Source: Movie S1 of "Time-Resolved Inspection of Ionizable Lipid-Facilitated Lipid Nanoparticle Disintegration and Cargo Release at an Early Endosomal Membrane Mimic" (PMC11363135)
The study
The authors tether single mRNA-carrying LNPs, made with the ionizable lipid DLin-MC3-DMA, to a flat, negatively charged supported lipid bilayer (POPC with 6 mol % POPS) on nanoporous silica. The bilayer mimics the charge of the early endosomal membrane. They lower the pH in steps and follow individual particles by fluorescence microscopy. There are no cells.

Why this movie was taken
It covers the first pH step, from 7.5 to 6.6 (the supplement's list says 6.5), made by rapid liquid exchange in a flow cell (<1 s in the field of view). LNPs are held by biotin-NeutrAvidin links, about 140 nm in average diameter. Single panel, TIRF; the green spots are LNPs, most likely the rhodamine-labelled lipid Rhod-DOPE shown in green (the channel is not labelled). Printed clock 0.0 to 299.7 s, 334 frames, so about 0.9 s apart (recording stated as 3 frames per second). Scale bar 5 µm. The exact moment of the pH change is not marked.

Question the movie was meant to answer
Does the fluorescence of individual tethered LNPs change after this pH step, and if so, in how many and when?

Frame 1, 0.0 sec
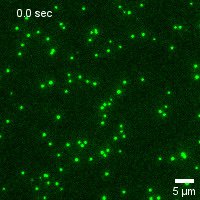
Each lipid nanoparticle packs mRNA with the ionizable lipid MC3 inside a shell of helper lipids, and biotin-NeutrAvidin links hold it just above a fluid bilayer whose POPS gives it the negative charge of an early endosomal membrane. At pH 7.5 MC3 should be mostly neutral, since its apparent pKa in LNPs is usually reported near 6.4, so little electrostatic attraction should pull particle and membrane together beyond the tethers. Acidification protonates MC3, as happens in a maturing endosome. Cationic MC3 can then pair with anionic POPS, which is thought to favour non-bilayer lipid structures, fusion and mRNA escape. The step to about pH 6.6 asks whether partial protonation is enough to start this. If the signal is Rhod-DOPE, fusion should release it into the bilayer as a spreading, fading halo, while closer contact, dequenching or detachment could also alter a particle's brightness.

The particles now look intact and docked: roughly a hundred compact spots scatter over about 50 µm of membrane, with little signal between them to suggest labelled lipid has spread. Their unequal brightness probably reflects differing size and dye content, and a few touching spots may be neighbours or aggregates. The system is probably still at pH 7.5, but one frame cannot confirm this.

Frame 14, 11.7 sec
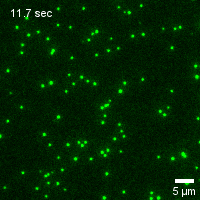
The tethered LNPs are drifting sideways while staying docked, as expected if their biotin-NeutrAvidin links sit on lipids that diffuse in a fluid bilayer. Two neighbours that began about 1 µm apart moved steadily to about 3 µm, one dim particle travelled some 3-4 µm, and many others barely shifted. Directions differ between particles, which fits diffusion better than drag from the flowing liquid.

Most moves are far shorter than the several micrometres a single bilayer lipid would cover in 12 s, so particles are probably slowed by several tethers or by pinning to the support. The brightest particles tend to be the least mobile, perhaps because larger ones carry more links. The separating pair were therefore neighbours, not an aggregate.

No particle clearly brightens, fades or spreads a halo, so there is no sign of lipid transfer or fusion. Either the acid has not yet arrived, or MC3 is not yet protonated enough to matter.

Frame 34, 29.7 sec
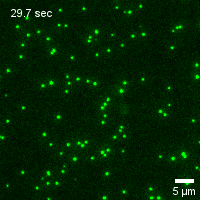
The docked LNPs keep diffusing on their tethers, and they still show no clear response to acid. The brightest particles barely move. Several dimmer ones cover 1-3.5 µm in 18 s, in different directions, which again fits tethers carried by fluid lipids of differing drag rather than flow.

Neighbours that come together can also part. One pair draws close enough to overlap near 21 s and is separate again by 27 s, while a dim particle lingers around a brighter one for over 10 s without visibly merging. LNP surfaces therefore do not appear strongly adhesive, although overlap below the resolution limit says nothing about actual contact.

A faint patch about 3 µm wide now appears in the middle of the field, where no particle was docked. It is probably an untethered LNP passing above the membrane, out of focus. A dispersing lipid halo is possible, but no nearby docked particle has disappeared to supply it, so I would not count it as fusion.

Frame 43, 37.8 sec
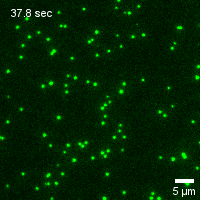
The LNPs stay docked and intact, but the whole population now changes together. Between about 30 and 31.5 s the slow particles brighten by some 6% and stay brighter, and from about 32 s the entire field starts to slide as one, by roughly 0.15 µm. Fusion would strike particles one by one, so this common step more likely marks the new buffer reaching the membrane. In another recording from this study a similar step and slide come shortly before most of the LNP losses, which supports that reading. The brightening itself may be only a small change in focus or evanescent illumination, although a uniform effect of pH cannot be excluded.

Near the centre, the elongated spot at the end of a short row opens by 34 s into two dim LNPs. Both stood apart in the row until about 22 s, so they had merely overlapped and neither fused nor divided. Other encounters are also transient: a dim particle leaves a bright pair and travels roughly 3 µm toward another. Surface attraction therefore still seems weak.

The faint central patch is gone within a second and leaves no docked particle, which favours a passing untethered LNP. No LNP disappears and no lasting halo forms.

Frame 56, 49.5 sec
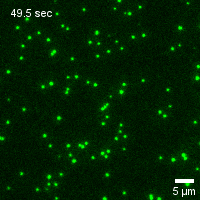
The tethered LNPs keep exchanging neighbours on the fluid bilayer, with still no clear particle-by-particle response to acid. Some pairs separate: two particles nearly touching at 38 s drift steadily to about 2 µm apart. Others converge, including a pair that closes from about 1.7 to 1 µm by 43 s and stays there, and three LNPs near the centre that tighten into a short row. Gaps near 1 µm far exceed the range of electrostatic attraction in buffer, so these groupings are probably chance encounters rather than adhesion.

One elongated pair becomes a single round spot, while another opens into two. No halo accompanies either change, so overlap explains the first better than fusion. A very dim, fast particle wanders several micrometres among brighter ones, perhaps a small LNP or lipid fragment with few tethers.

The small brightening shared by the slow LNPs at about 31 s persists but grows by only another 1-2%. Without loss of a docked LNP, MC3 protonation, if begun, has not visibly driven lipid transfer.

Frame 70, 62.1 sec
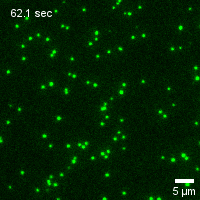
The tethered LNPs stay mobile and separate on the bilayer, and none yet shows a convincing response to acid. If protonated MC3 were gripping POPS strongly, extra contact with the membrane should slow the particles, but no general slowing is apparent. Many dim and mid-bright LNPs still shift by about 1 µm, and one very dim particle covers roughly 4 µm in 12.6 s. Taken as a rough random walk, these moves suggest about 0.02 µm²/s for the former and 0.3 µm²/s for the latter, the fast one perhaps held by a single tether.

A dim LNP meets a brighter neighbour, overlaps it near 56 s and is about 2 µm away again by 62 s, with both still visible. This argues against fusion or lasting adhesion. Another pair closes from about 2 µm into one elongated spot; without a halo, overlap is likelier than merging. The brightest, slowest LNPs keep their intensity, so lipid release or dequenching remains undetected.

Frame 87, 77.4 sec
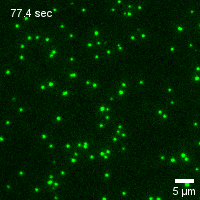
The tethered LNPs continue to diffuse and meet as separate bodies, with no clear response to acid a quarter of the way through the recording. One pair splits as its dimmer member travels steadily from about 1.3 to 3.3 µm away, while its partner hardly moves, so each LNP evidently rides on its own tethers.

More telling is a close pair that turns through well over 90° while its spacing opens to about 1.2 µm by 70 s and tightens again by 77 s. A rigid dimer or particles fused together would not stretch like this. Two loosely associated or merely neighbouring LNPs fit better.

Around a bright central LNP, neighbours overlap near 67 s, then a dim particle stands about 1.4 µm away by 77 s. This supports reading such mergers as overlap. The slow, bright LNPs keep their intensity and shed no halo, so MC3 protonation, if under way, has still not produced detectable lipid transfer.

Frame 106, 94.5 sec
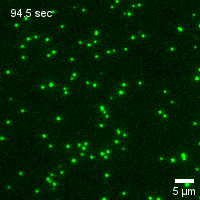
The tethered LNPs keep separating after close encounters, so the membrane is still fluid and the particles still do not bind each other firmly. Two close pairs, one blurred into a nearly round spot at about 82 s and the other into an elongated one, reopen and stand about 1.2 µm apart by 94.5 s. Both had been resolved as pairs before 77 s, so each simply overlapped; fusion would not be expected to reverse this way. Another pair opens from about 0.8 to 3 µm as both members move.

Elsewhere LNPs converge: those around the bright central particle line up in a short row, and one close pair blurs into an elongated spot, without a halo.

One very dim particle moves too fast to follow without gaps. If those gaps are joined correctly it wandered about 8 µm in 17 s, roughly 1 µm²/s if random, within a factor of a few of lipid mobility in this kind of bilayer (3.2 µm²/s, PMC12673520). It is probably a small LNP or lipid fragment on one tether.

The slow, bright LNPs stay put. They have begun to dim together, by about 5% since 60 s, as gradual bleaching would do. Partial MC3 protonation, if it has occurred, has still not produced visible lipid transfer or tighter membrane binding.

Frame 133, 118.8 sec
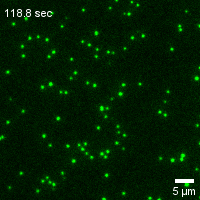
The LNPs remain discrete and keep diffusing on their tethers, still without a clear response to acid. One dim particle overlaps a neighbour near 103 s, parts, overlaps again near 111 s and then leaves, finishing about 1.4 µm away. Another merges visually with the bright central LNP, then reappears on a different side, about 1.5 µm off. Such reversible meetings argue against fusion or firm LNP-LNP adhesion.

A bright elongated spot among the sparse particles resolves into two dimmer ones by 111 s, so high brightness sometimes means overlapping LNPs rather than one large, heavily tethered particle. A trio of moderately bright LNPs barely moves, although its members sit about 1-1.5 µm apart. Each is therefore probably held independently, by pinning or several tethers, so mobility does not simply follow brightness.

The slow particles continue their slight shared dimming, about 3% over this interval, and no halo spreads. A uniform fade points to bleaching rather than to lipid leaving individual LNPs. If MC3 is now partly protonated, that has produced neither visible lipid transfer nor general slowing.

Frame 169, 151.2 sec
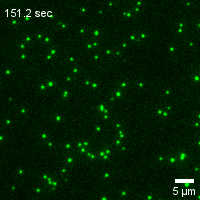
The LNPs remain separate and mobile halfway through the recording, with no convincing fluorescence response to acid. Two members of the lower central row close from about 1.7 µm into one compact spot by 135 s, then reopen and stand about 1 µm apart. Two LNPs in the neighbouring group also blur together near 140-146 s and part again. Both cases fit overlap rather than fusion. Another close pair turns by nearly 90° and ends overlapped, its outcome still open.

A fairly bright LNP beside the row drifts about 1 µm while the trio barely moves relative to its earlier layout. Across the population brighter LNPs do tend to be slower (rank correlation about -0.4), but the spread is wide, so tether number or pinning probably matters as well as size. A particle now sits about 2 µm inside the edge of the field, probably having diffused in, though late binding is possible.

The slow LNPs shed no halo and only dim slightly together, to about 10% below their brightness at 60 s. Median mobility is unchanged at under 0.001 µm²/s. Partial MC3 protonation, if reached, has produced neither visible lipid transfer nor general arrest on the POPS membrane.

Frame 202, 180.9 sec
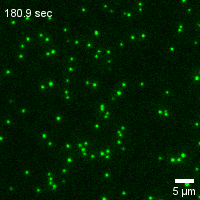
The LNPs still respond as separate tethered bodies, and the close pair whose outcome I left open has now resolved. Its members overlap until about 161 s, open steadily from 166 s and end about 1.4 µm apart, so they had not fused. The brightest compact pair also divides, leaving two LNPs about 1.5 µm apart, while their more isolated neighbour hardly moves.

In the upper part of the field, two LNPs overlap near 157 s and part; the dimmer one then moves about 3 µm from its former partner and comes within 1.5 µm of others. Another LNP travels about 3 µm while nearby particles stay almost fixed, which fits unequal tether drag or pinning rather than flow. The bright central spot now shows two lobes, consistent with two close LNPs.

No docked LNP departs from the rest by brightening or fading; all lose about 5% together, which suggests bleaching. No halo spreads. If MC3 is partly protonated, about 30 s more has still not brought visible lipid transfer or firm LNP-LNP adhesion.

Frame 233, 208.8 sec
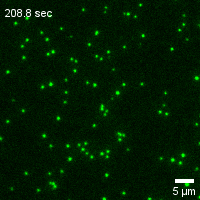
One tethered LNP has been lost, the first candidate response to the acid step. In the upper part of the field, a fairly bright LNP held almost the same position and, apart from the slow shared fade, the same brightness until 206.1 s. At 207.0 s it is absent, while its neighbour about 2.7 µm away keeps its own brightness. The abrupt, complete loss of a many-dye particle does not suit gradual bleaching, and no other particle gained its signal.

Fusion now looks likelier than departure. In the first frame after the loss, the membrane 1.3-3 µm around the vacated site is slightly brighter, about three times the usual frame-to-frame variation, and it is back to normal within a second. Lipid diffusing at about 3 µm²/s, as in bilayers of this kind (PMC12673520), would thin out that fast. The halo is faint and seen once, so detachment into the buffer remains possible. A very dim spot nearby was there before the loss and is unrelated.

Elsewhere the LNPs behave as before. One travels about 5 µm, overlaps a neighbour near 204 s and parts to 1.2 µm, so surface attraction still seems weak. Partial MC3 protonation, if reached, has therefore produced at most a rare event, not a population-wide response.

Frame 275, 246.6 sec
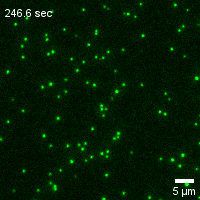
The LNPs still show no population-wide response to acid, and the loss at 206-207 s remains an isolated candidate: I can identify no second disappearance of a docked particle in the next 38 s. The slow, bright LNPs keep their positions, fade only slightly and together, and shed no halo.

Reversible encounters continue to argue against fusion or firm LNP-LNP adhesion. In the lower central row, two LNPs blur into a spot near 221 s, look single until about 234 s, then reopen to about 1.7 µm. Left of centre, a mobile LNP approaches a brighter neighbour to about 1.5 µm at 230 s and leaves, ending about 2.3 µm away. In the compact lower group, one member strays about 2 µm and returns by diffusion.

One fairly bright LNP enters at the upper edge, probably carried in on mobile tethers. Such exchange makes a simple particle count a poor measure of fusion. If the particles are now at about pH 6.6, partial MC3 protonation appears insufficient to make most of them fuse or grip the POPS membrane.

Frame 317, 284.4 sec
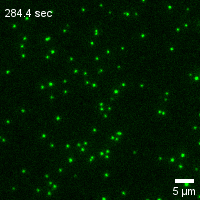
A second, much dimmer docked particle has been lost, while the rest keep diffusing and meeting as intact LNPs. Near the left edge, a faint particle with about a third of the signal of the LNP lost at 206-207 s had stayed almost in place at steady brightness. It is present at 258.3 s and gone at 259.2 s, and it does not reappear nearby. Fusion, detachment or bleaching of its few dyes could each do this; a halo from so little lipid would be lost in the background.

Above the centre, two neighbouring LNPs each travel about 3 µm, roughly 0.07 µm²/s if random, so the mobile ones have not been arrested. A dim LNP comes within about 2 µm of one of them near 272 s, then leaves. In the lower left group, an elongated spot opens into two LNPs by 253 s. Upper left, a close pair overlaps, partly reopens, then turns and overlaps again; its outcome is open.

The slow, bright LNPs shed no halo. They have dimmed together by more than a quarter since 60 s, probably by bleaching. MC3 is probably too weakly protonated at this pH to drive frequent fusion, though nonfluorescent changes such as ion uptake would be missed.

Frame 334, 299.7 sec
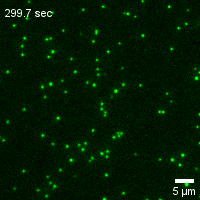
The tethered LNPs end the recording mostly intact and diffusing on a fluid bilayer. The upper-left pair I left open has now resolved: it stays overlapped until about 294 s, then parts to roughly 1.2 µm, so the two had not fused. A lower-central pair also opens as a third LNP moves in beside it. Above the centre, two mobile LNPs close from about 4 to 2 µm, swing around each other and finish about 1.5 µm apart, still distinct.

A dim particle near the upper edge drifts onto its neighbour by about 297 s, and the joint spot grows brighter, so it overlaps rather than disappears. No halo spreads. The slow, bright LNPs end about 30% dimmer than at 60 s, a fade that the whole population shares and that bleaching explains best. Their median mobility, about 0.001 µm²/s, is no lower than at the start.

Among roughly a hundred LNPs, the candidate responses are the bright particle lost at 206-207 s, probably by fusion, and the faint one lost at 258-259 s. At pH near 6.6, MC3 is probably protonated too little to overcome the barrier to fusion with the POPS membrane; in later work on MC3 LNPs, fusion and a sharp drop in mobility set in between pH 6.5 and 6.0 (PMC12673520).

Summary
MRNA-carrying LNPs are held by biotin-NeutrAvidin links on a fluid, POPS-containing bilayer that mimics the charge of the early endosomal membrane. Acid should protonate MC3, letting it pair with anionic POPS and possibly drive fusion. At about 30.6-31.5 s all slow LNPs brightened together by about 6% and the field began a small common slide, which probably marks the buffer exchange rather than a response of single particles. Most LNPs then stayed compact and docked. Many barely moved, whereas dim ones often travelled several micrometres in different directions, as expected for tethers diffusing with membrane lipids under unequal drag. Close encounters were commonly reversible: pairs separated by 94.5 s, after 166 s and after 294 s, which argues against fusion or firm adhesion in those cases. One nearly stationary LNP in the upper field vanished between 206.1 and 207.0 s with a faint, one-frame halo, and a much dimmer one vanished at 258-259 s. No population-wide loss, lipid spreading or arrest followed by 299.7 s; the shared fade of about 30% after 60 s is probably bleaching. MC3 was probably too weakly protonated to overcome the fusion barrier often.

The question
Almost all LNPs showed only changes shared by the whole population: the small step near 31 s and the slow fade. Among roughly a hundred, two lost their signal abruptly. The upper LNP, steady from 0.0 to 206.1 s, is gone at 207.0 s; its faint halo favours fusion, but detachment is possible. The second, about a third as bright, is gone at 259.2 s, and could also have bleached. Apparent brightening of single spots often came from overlapping neighbours. The movie therefore answers the question for large, common responses: they are absent. Exchange of mobile particles prevents an exact count, and saturation of the brightest spots hides small changes. The pH change is unmarked. If the step near 31 s is the exchange, the two losses came roughly 176 and 228 s after it.

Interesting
1. LNP mobility differs widely: the median is about 0.001 µm²/s, while the fastest few percent exceed 0.02 µm²/s. Brighter LNPs tend to be slower, but with much scatter, so size, tether number and pinning may all contribute. The difference is clear but its cause is not. Mobility did not drop after 31 s, in line with later work in which it fell only moderately at pH 6.5 and by 88% at pH 6.0 (PMC12673520). Tracking particles while varying biotin density would separate these causes.

2. Four LNPs below the centre lie closer together at 208.8 and 299.7 s than at 0.0 s, although they loosened in between. Chance, a local trap in the support or weak membrane-mediated attraction could gather them. Attraction is a low-confidence guess. Pair-distance statistics against simulated diffusion, with pH 7.5 and POPS-free controls, would help.

3. Both lost particles were almost immobile beforehand. Tight membrane contact might favour fusion, but two events cannot show this, since most LNPs are slow. In another recording of this study many LNPs vanish and nearly all leave a brief halo, generally stronger than the one here. Faster imaging with separate LNP-lipid and mRNA labels would distinguish lipid transfer from departure and test whether slow particles respond more often.

